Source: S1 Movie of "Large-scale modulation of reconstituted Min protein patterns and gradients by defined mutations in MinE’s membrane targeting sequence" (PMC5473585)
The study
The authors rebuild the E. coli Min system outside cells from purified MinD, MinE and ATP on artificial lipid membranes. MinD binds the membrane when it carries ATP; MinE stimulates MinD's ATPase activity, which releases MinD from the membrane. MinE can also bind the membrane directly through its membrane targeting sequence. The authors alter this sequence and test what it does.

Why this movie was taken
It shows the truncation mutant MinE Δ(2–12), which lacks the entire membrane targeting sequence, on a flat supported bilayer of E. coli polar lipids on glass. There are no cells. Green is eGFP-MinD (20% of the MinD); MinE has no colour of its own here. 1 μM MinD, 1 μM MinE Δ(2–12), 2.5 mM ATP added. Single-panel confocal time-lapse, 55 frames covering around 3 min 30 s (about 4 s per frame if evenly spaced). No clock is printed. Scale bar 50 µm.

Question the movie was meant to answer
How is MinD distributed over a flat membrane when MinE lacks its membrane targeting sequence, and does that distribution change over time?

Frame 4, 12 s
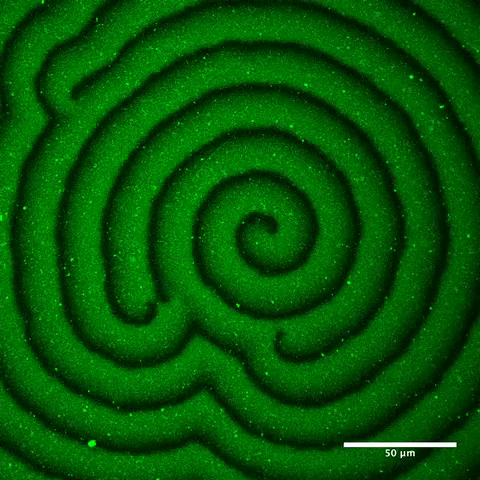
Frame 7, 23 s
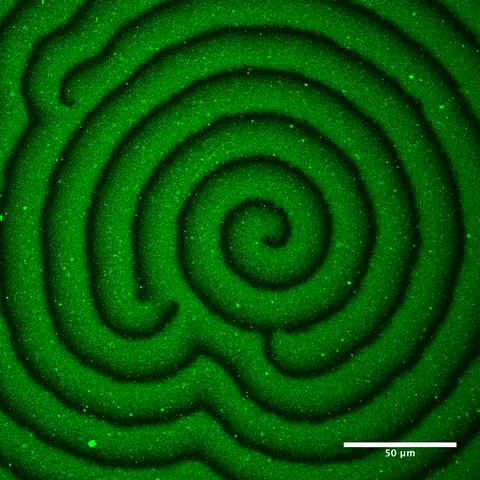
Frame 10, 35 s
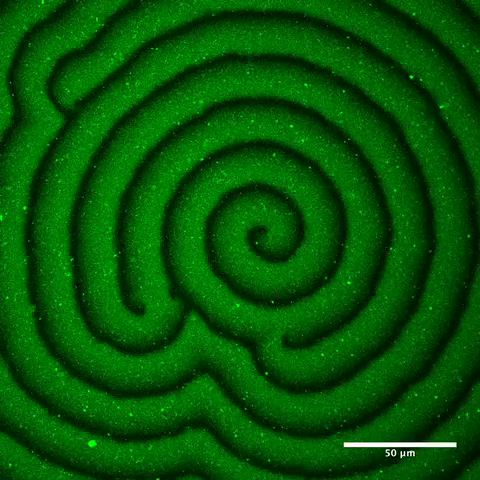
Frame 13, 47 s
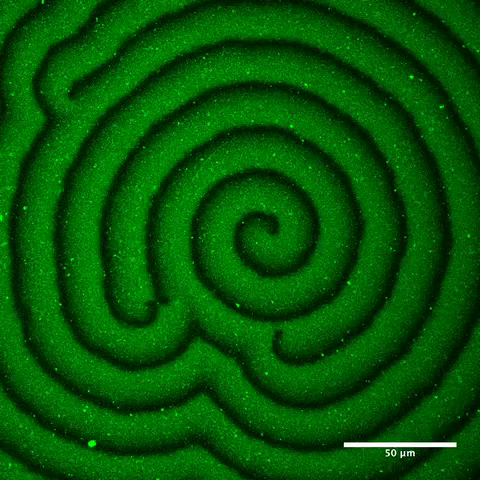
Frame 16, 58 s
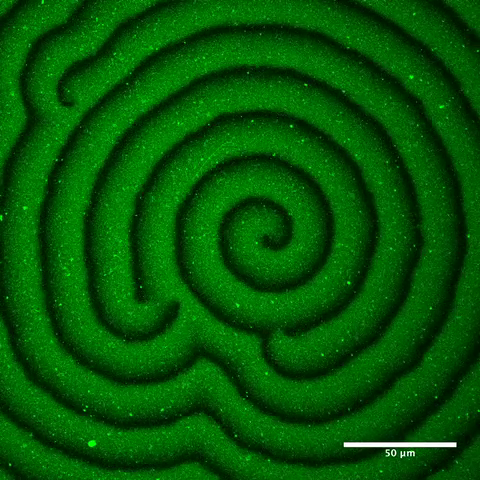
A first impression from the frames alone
Two MinD wave tips only about 12 µm apart meet every cycle yet never eliminate each other. The hook and the neighbouring inner valley join at about 16, 51, 82-86, 117, 148 and 183 s, sometimes as a small cross. MinD then fills a different link, so the ends appear to swap and the pair survives. The tips sit closer than one wavelength. Established theory says opposite-handed tips can annihilate at short range, so persistence needs explaining. Possible causes are a bound pair re-created each time by the arriving core arm, or a small defect holding them apart.

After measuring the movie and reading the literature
Neighbouring Min wave tips rotate the same way
In one movie, two ends of MinD waves about 12 µm apart touch once every turn without cancelling; both rotate in the same direction, and two tips of the same handedness cannot destroy each other.

On a flat membrane with MinE lacking its membrane targeting sequence, MinD forms steady spirals. Left below the main core, two dark wave ends meet every cycle and part again. The first reader asked why they do not cancel, assuming they turn in opposite directions. What follows rests on one pair in one movie; the paper has no second flat-membrane movie.

The observation is right. The contact recurs in 6 of 6 cycles, 33.4 s apart. The tips are 11.67 µm apart, about 0.62 of the wavelength. There is no stage drift or repeated frame.

The assumption is wrong. I mapped the oscillation phase and counted how it winds around each tip. Both tips carry +1; the core and the lower-right tip carry -1. The pair total is +2 in every frame tested, contacts included, in nine of nine analysis settings and in two independent halves of the pixels. A simpler check agrees: the dark arm sweeps about 6.2 turns one way around both paired tips and the other way around the core and lower-right tip. Two tips of the same handedness cannot destroy each other, because total winding is conserved; this is established topology.

The touching follows too. Midway between like tips the phase must have a saddle, and I find one, index -1. When the dark trough passes a saddle it crosses itself as an X and relinks (inference). That is the 'small cross' and the apparent 'swap': the arms change partners, the tips do not.

Some results limit this. In a generic oscillator model, which is not a Min model, same-handed pairs survived in 5 of 5 runs, but opposite pairs also survived in 2 of 5, including at 0.62 wavelength. Handedness is therefore sufficient, but not shown to be the only reason. Seeded with the measured pattern, the model widens the gap from about 28 to 35-41 px, while the real gap stays near 27 px. The tips slip by about 5 degrees per minute, so they are not strictly locked. What sets the spacing, whether confinement by neighbouring waves or weak pinning, is untested.

The paper mentions only spiral and travelling waves, and its one figure of this experiment gives stills. Same-handed tips under a wavelength apart are known in other media. I found no Min description in a limited search. This is an ordinary consequence of topology in a new setting.

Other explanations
1. Opposite-handed pair that should annihilate (reader's premise). Against: equal winding in all 9 settings and equal rotation sense; the same code finds opposite signs at the core and lower-right tip. Probability 0.02.
2. A membrane defect holds the tips. For: little movement in 148 s (0.95 and 0.56 µm), and the gap is steadier than in the model. Against: no speck seen, mean intensity at the sites is ordinary (96 against median 88.6, SD 11.3), the tips do drift, and survival needs no pin. Weak invisible pinning as an added cause of the spacing: 0.15.
3. Pair re-created each cycle by the arriving core arm. Against: the +2 charge is uninterrupted at 4 s sampling. Probability 0.02. Core waves may help confine the pair: untested.
4. Only one true singularity. Against: each small loop gives +1 in every frame. Probability 0.01.
5. Frame-rate or display artefact. Against: 6 of 6 cycles at different frame phasing, and the folded cycle agrees. Probability 0.01.

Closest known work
Nearest: PMC3732196 (opened; model network of neurons) states that multi-armed spirals form only when tips are less than a wavelength apart and rotate in the same direction, and lists Zemlin et al. 2006, 'Dynamics of bound states of same-chirality spiral waves' (title seen in its references; not opened). Same: co-rotating tips under a wavelength apart coexist. Differs: not Min, and there the arms form one expanding spiral.
PMC10896354 (opened; cardiac models): pairs that came close were always opposite in chirality and always annihilated. Differs: this pair is same-handed.
PMC5217063 (opened; Min in chambers): spiral centres annihilate as chambers get large; searched terms found no same-handed pair.
PMC3854456 (opened; Min model): spiral induced by initial condition; no pair found.
PMC8155659 (opened): no match for spiral, defect or singularity.
Left as new: only one example of the known same-handed pair in the Min system.

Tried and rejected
Time-shuffled frames as a null still gave five singularities: shuffling remixes the same spatial modes, so it is not a valid null. Controls used instead: mirrored movie, empty-area loop, disjoint pixel halves, and nine smoothing/lag settings. Visible speck as a pin: none. Repeated frames: none. Strict phase locking of the tips: not supported. Claim that opposite tips must annihilate at this spacing: not supported by the model. Repeat in other movies: not testable.

